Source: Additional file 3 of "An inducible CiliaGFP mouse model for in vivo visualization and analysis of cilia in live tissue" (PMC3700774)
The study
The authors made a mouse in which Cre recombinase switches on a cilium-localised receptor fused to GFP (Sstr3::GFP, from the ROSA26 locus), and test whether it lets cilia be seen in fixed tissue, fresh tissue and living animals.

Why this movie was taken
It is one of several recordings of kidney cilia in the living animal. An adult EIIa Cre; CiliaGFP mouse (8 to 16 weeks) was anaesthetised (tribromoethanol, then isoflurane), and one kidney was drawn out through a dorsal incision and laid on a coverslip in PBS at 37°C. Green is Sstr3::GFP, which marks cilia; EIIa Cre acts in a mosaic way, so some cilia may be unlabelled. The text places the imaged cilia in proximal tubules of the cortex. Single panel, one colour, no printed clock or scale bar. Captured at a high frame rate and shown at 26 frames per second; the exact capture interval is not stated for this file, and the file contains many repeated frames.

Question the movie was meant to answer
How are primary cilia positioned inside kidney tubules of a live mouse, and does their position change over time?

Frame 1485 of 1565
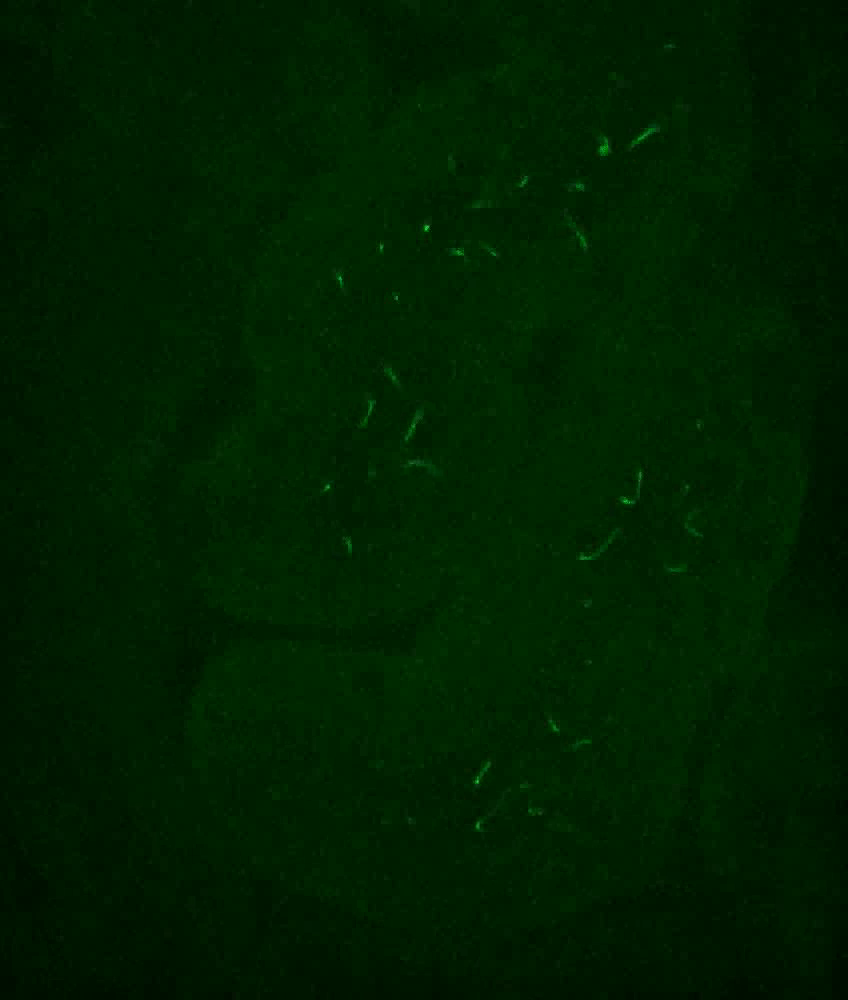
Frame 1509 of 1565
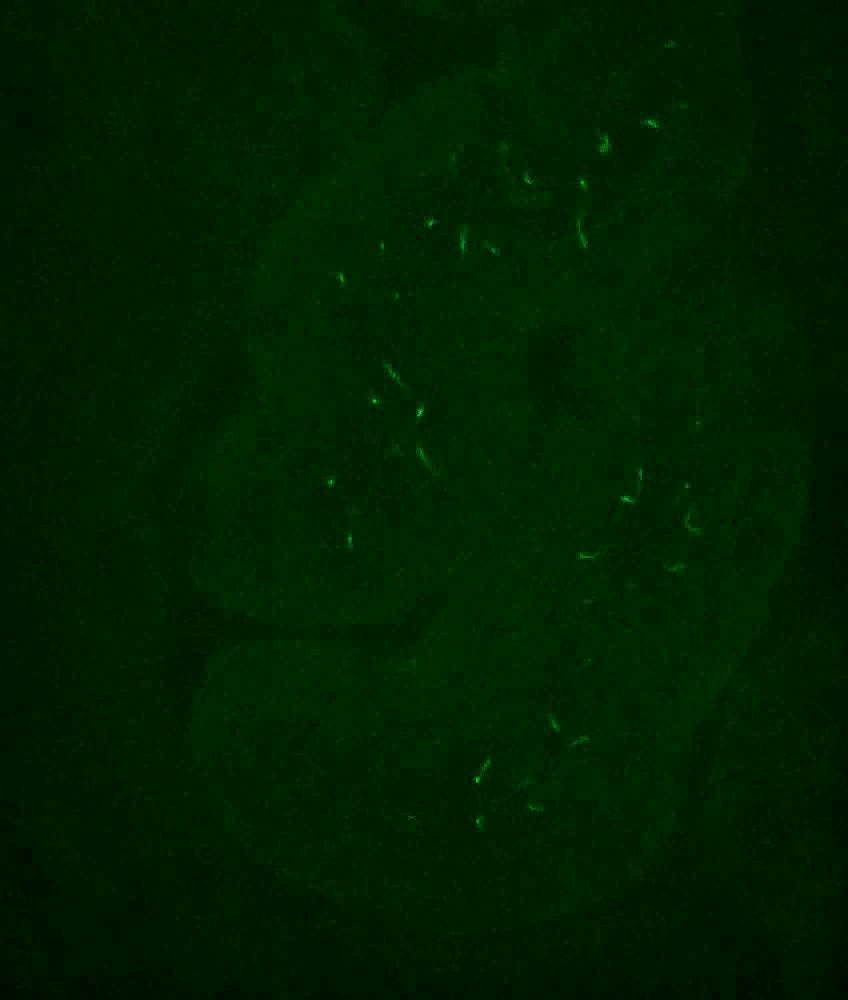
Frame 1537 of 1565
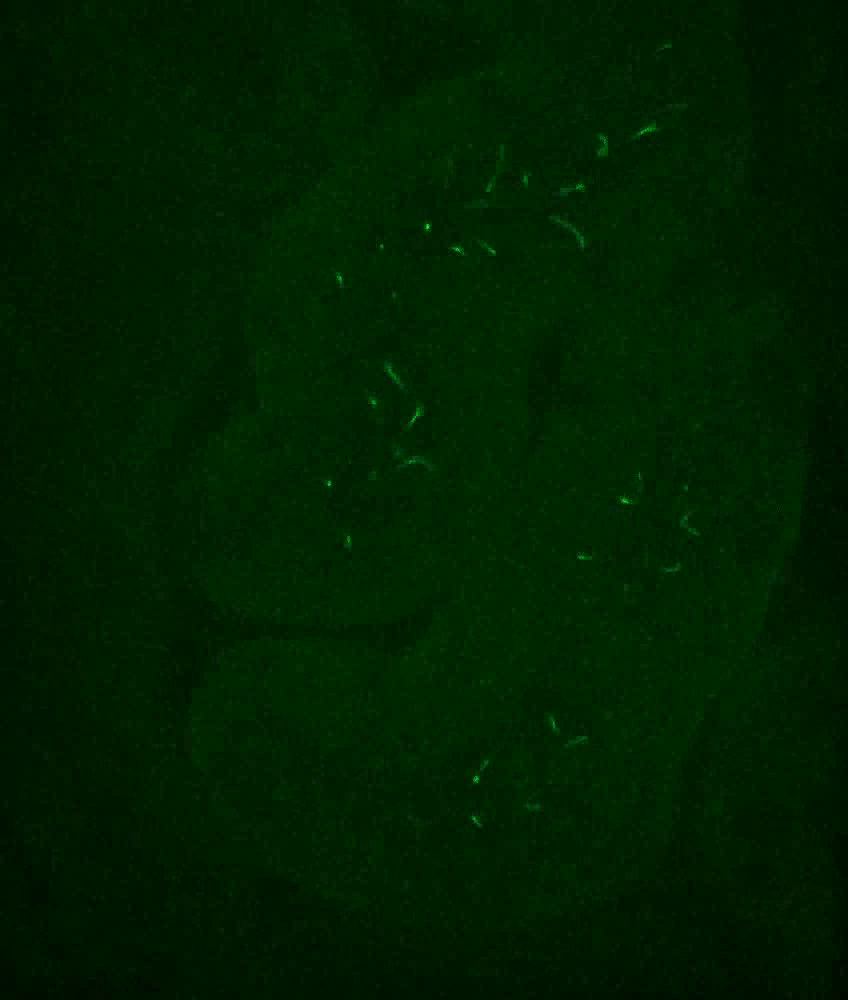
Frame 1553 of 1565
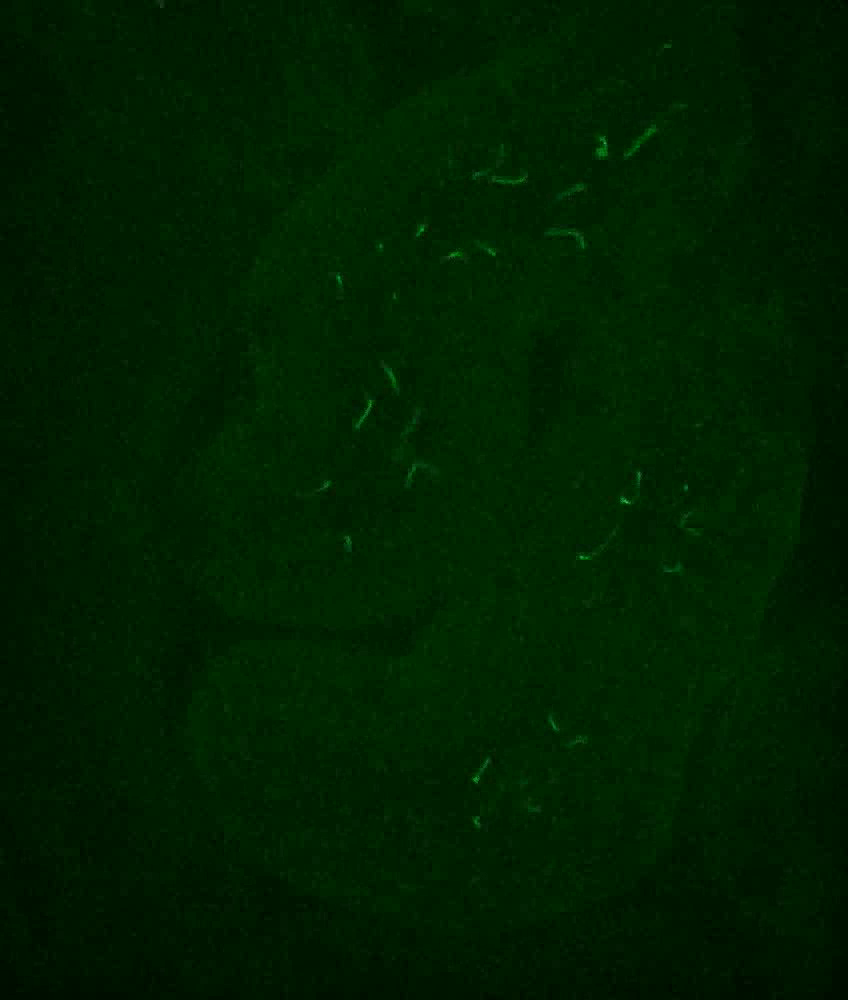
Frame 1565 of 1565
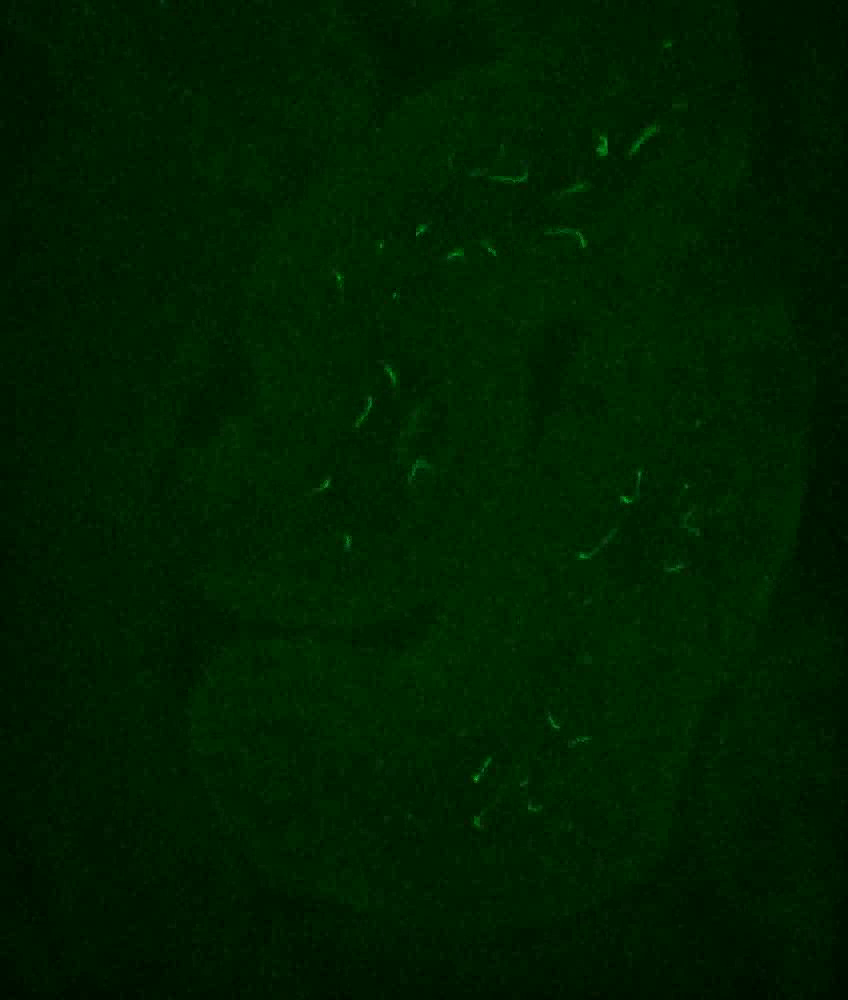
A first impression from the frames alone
A slow build-up releases the cilia from their bent posture to upright and past it, then they recover abruptly. Seen: swings grow from about frame 1420. By 1509-1520 the upper-limb bent cilium is near upright or beyond, and bent postures are almost fully restored by 1553. The build-up takes about ninety frames and the recovery about fifteen to twenty, so the event is strongly asymmetric. Known: primary cilia do not beat, and flow can hold them over. Inference: the usual bent shape is a loaded state, and the load failed progressively and then returned suddenly. Candidates are a fall in single-nephron filtration, a brief downstream obstruction such as a pelvic or ureteral contraction, a heart-rate or breathing disturbance, or a shift of the exposed kidney that kinks the tubule. The tissue began to drift at about frame 1450, after the swing had started to grow, which weakens drift as the first cause.

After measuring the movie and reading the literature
Some kidney cilia let go, then return
Near the end of a film of a living mouse kidney, about a quarter of the labelled cilia, all in one part of the view, flipped rhythmically, stayed away from their usual bent posture for a moment and then returned to it, perhaps because urine flow there briefly failed.

No flow, heartbeat or pressure was recorded, so any cause below is inferred.

In a living mouse nephron, primary cilia usually lie bent along the tubule, which the authors attribute to filtrate flow. Near the end of this movie some let go and recover. Of 38 segmented cilium-like objects, 10 clearly changed shape at frames 1510-1534, against 0 of 38 in each of four control windows, and 10 of 10 recovered. All ten lie in the upper and middle-left area (10 of 23); none of 15 elsewhere passes the same test, though two long cilia there, J and M, lose tail brightness and recover late. Many unchanged objects are short and could conceal a change. This is a regional event, narrower than the first reader's account.

Six upper cilia chosen because they change give the timing. Their bent score was 1.00 +/- 0.11. From about 1456 they flipped in alternate sampled frames, troughs deepening to 0.18 at 1498 while the intervening frame at 1495 was still 0.96. From 1510 to 1534 all scores were 0.09-0.13; by 1549 the score was 0.92. Loss takes about 50 frames and recovery 12-15, so the asymmetry stands, but onset at 1420 and a ninety-frame build-up do not. All five measured cilia returned within 7 degrees; two of five clearly passed 90 degrees in projection.

The best reading is that forward flow in this region fell to near zero and returned. A pulsing flow with a falling mean would give swings, then release. The swing is 4.3-4.4 Hz if the file is 26 frames per second, near the paper's 4.58 Hz, but near our sampling limit. Files 4 and 5 show flipping and flipping that stops; 0 of 2 shows this return.

Tissue movement is the strongest rival as cause. The field moved 5 pixels, background correlation fell slightly, and earlier swings track drift with no clear lag (r = -0.48). Swings crossed threshold before drift in 8 of 9 settings, but the order for mean posture is mixed. At equal displacement posture differed (0.34 at 1501, 0.88 at 1549), so displacement alone does not set posture; a kink could still stop flow. The regional pattern argues against a whole-kidney cause. Breathing-rate motion continued; heartbeat loss is undecided.

The paper partly reports this: occasional reversal in file 3, and oscillation that comes and goes. Figures 3 and 4 and Additional file 1 do not show it. The nearest opened papers, the source and its commentary, give the same flow idea. What remains new is one grouped, reversible sequence with a time course.

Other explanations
1. Shift, kink or squeeze of the exposed tubule as upstream cause (it could itself stop flow), about 40%. For: effect is regional; field moved 5 px; background deformed slightly; before the event swings already tracked drift (r = -0.48, frames 700-1440, peak at zero lag); at 840-890 both occurred together. Against: swings passed threshold before drift in 8 of 9 settings, by 3-24 frames, but with mean posture as the measure drift came first in 2 of 9 and they tied in none, so order is only suggestive; same displacement gave different posture (0.34 at 1501, 0.88 at 1549).
2. Downstream back-pressure, about 20%. For: tips cross over in 2 of 5, fast return. No test.
3. Fall in filtration or blood pressure, about 25%. For: the authors' explanation of swings. Against: regional effect; no detectable change in tissue motion.
4. Drift or focus artefact only, about 5%. Against: matching allowed shifts; sharpness unchanged; new tip directions. Tilt or local depth change is not fully excluded.
5. Strobing, under 5% for the plateau (successive frames sample opposite phases, nine frames all released); it may distort the swing growth.
6. Active beating, under 3%: paper's movement stops at death.
Remaining share: cause unknown.

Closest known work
Nearest: PMC3700774 (source, opened): same movie; reports bent posture, occasional reversal, oscillation in 5 of 11 mice that comes and goes, release at death. New here: the grouped, reversible sequence and its time course in one recording.
PMC3700750 (opened): commentary; flow holds cilia flat and lower heart rate gives back-and-forth motion. No transient.
PMC2670312 (opened): rat tubular pressure and blood flow oscillate at about 0.01-0.05 Hz; no cilia, much slower.
PMC8210690 (opened; searched words not found): dye-based single-nephron filtration, a possible test.
PMC10620968 (abstract only): nephron flow and pressure oscillators; no cilia.
Eight searches found no paper describing a brief grouped release of kidney cilia in a living mammal.

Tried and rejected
- 'Nearly the whole labelled group' (my first draft): rejected by the count, 10 of 38.
- First drift script gave no result; rerun on smaller images.
- Template scores without drift correction gave false slow changes in J-O; replaced.
- Travelling wave: recovery 1540-1549 above, J 1552, not in clean positional order; M's automatic crossing at 1528 is noise.
- Cardiac pulse loss: not resolvable in about ten samples.
- Swing-before-drift as a firm ordering: not robust.
- Onset at 1420: not supported.

